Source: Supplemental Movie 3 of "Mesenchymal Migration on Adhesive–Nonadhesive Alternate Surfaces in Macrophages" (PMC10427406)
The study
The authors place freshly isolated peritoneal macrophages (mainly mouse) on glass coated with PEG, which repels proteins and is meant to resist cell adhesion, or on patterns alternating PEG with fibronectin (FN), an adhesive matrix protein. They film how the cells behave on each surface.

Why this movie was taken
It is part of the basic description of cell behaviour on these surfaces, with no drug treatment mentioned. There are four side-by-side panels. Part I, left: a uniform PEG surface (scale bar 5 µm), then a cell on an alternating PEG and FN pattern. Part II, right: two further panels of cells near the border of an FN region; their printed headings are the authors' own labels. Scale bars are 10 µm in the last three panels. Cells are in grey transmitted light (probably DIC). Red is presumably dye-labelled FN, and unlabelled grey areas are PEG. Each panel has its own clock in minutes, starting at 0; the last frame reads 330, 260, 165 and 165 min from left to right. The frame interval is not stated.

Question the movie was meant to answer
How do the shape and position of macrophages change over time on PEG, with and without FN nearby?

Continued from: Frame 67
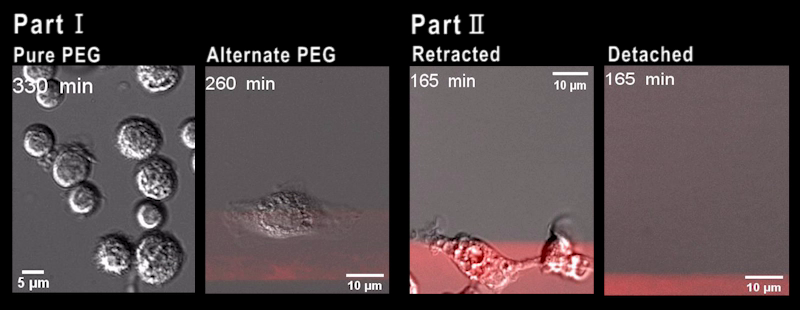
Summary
Macrophages spread when integrins link actin to a fixed ligand. Here cells pushed membrane out on every surface, probably by actin assembly, but spreading lasted only where cells touched fibronectin. On uniform PEG, cells grew fringes, became oval or pear-shaped for minutes at a time and jostled, yet none flattened through 330 minutes. The lone cell wandered round for about two hours, met the fibronectin stripe at about 115–120 minutes, flattened between 125 and 140, and stayed spread across the border to 260.

Cells with a fibronectin foothold made long excursions over PEG. The vacuole-filled macrophage reached about 45 µm out at 100 minutes, recoiled to the border at 110, reached 31 µm at 150 and recoiled again by 160. Myosin tension probably peeled its front off PEG while integrin anchors held. The cell at the other border repeatedly extended and lost sheets, pulled its last foot off fibronectin by 105 minutes, crumpled, was compact and raised by 115 and was gone at 120.

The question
Without fibronectin, macrophages keep a rounded body, change shape only temporarily and shift by micrometres (uniform PEG, 0 to 330 minutes). With fibronectin in contact, they spread or extend tens of micrometres over PEG, then remain astride the border (lone cell, 165 and 260 minutes), retract (vacuole-filled cell, 105 against 110 and 155 against 160 minutes) or detach (other border, 105 against 120 minutes). The movie answers the descriptive question clearly for these cells. It answers the reason only partly: one cell represents each outcome near fibronectin, actin, adhesion and force are not measured, and the lone cell's approach could be drift rather than attraction. These are not the only outcomes: in Movie 1 of the same study, a macrophage bridges a PEG gap to the next stripe and then frees its tail.

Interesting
1. The vacuole-filled macrophage packs large vacuoles into its stalk and recoils much faster than it advances. They may be macropinosomes, perhaps storing membrane or signalling stress. I am confident they are inside the cell, but unsure of their origin or role. Fluorescent dextran uptake and macropinocytosis inhibitors would test this. Macrophages on weakly adhesive laminin make abrupt slingshot shape changes that blebbistatin suppresses (PMC10881148), so low-dose blebbistatin would test whether myosin drives the recoil here.

2. Only a few micrometres of overlap with fibronectin preceded spreading of the lone cell, whose first clear lamella reached over PEG, away from the stripe. Local integrin signalling may activate the whole cell, or the cell may lay its own matrix on PEG. The timing is clear, causation only moderately so. Integrin-blocking antibodies, interference reflection imaging and staining for deposited matrix would help.

3. Losing the last fibronectin foot preceded rounding and loss within about 15 minutes, whereas the crossing cell in Movie 1 lets go only after its front reaches fibronectin, and survives. Anchorage somewhere may sustain PEG contacts, but this is one cell of each kind. Laser-cutting feet in many cells would test it.

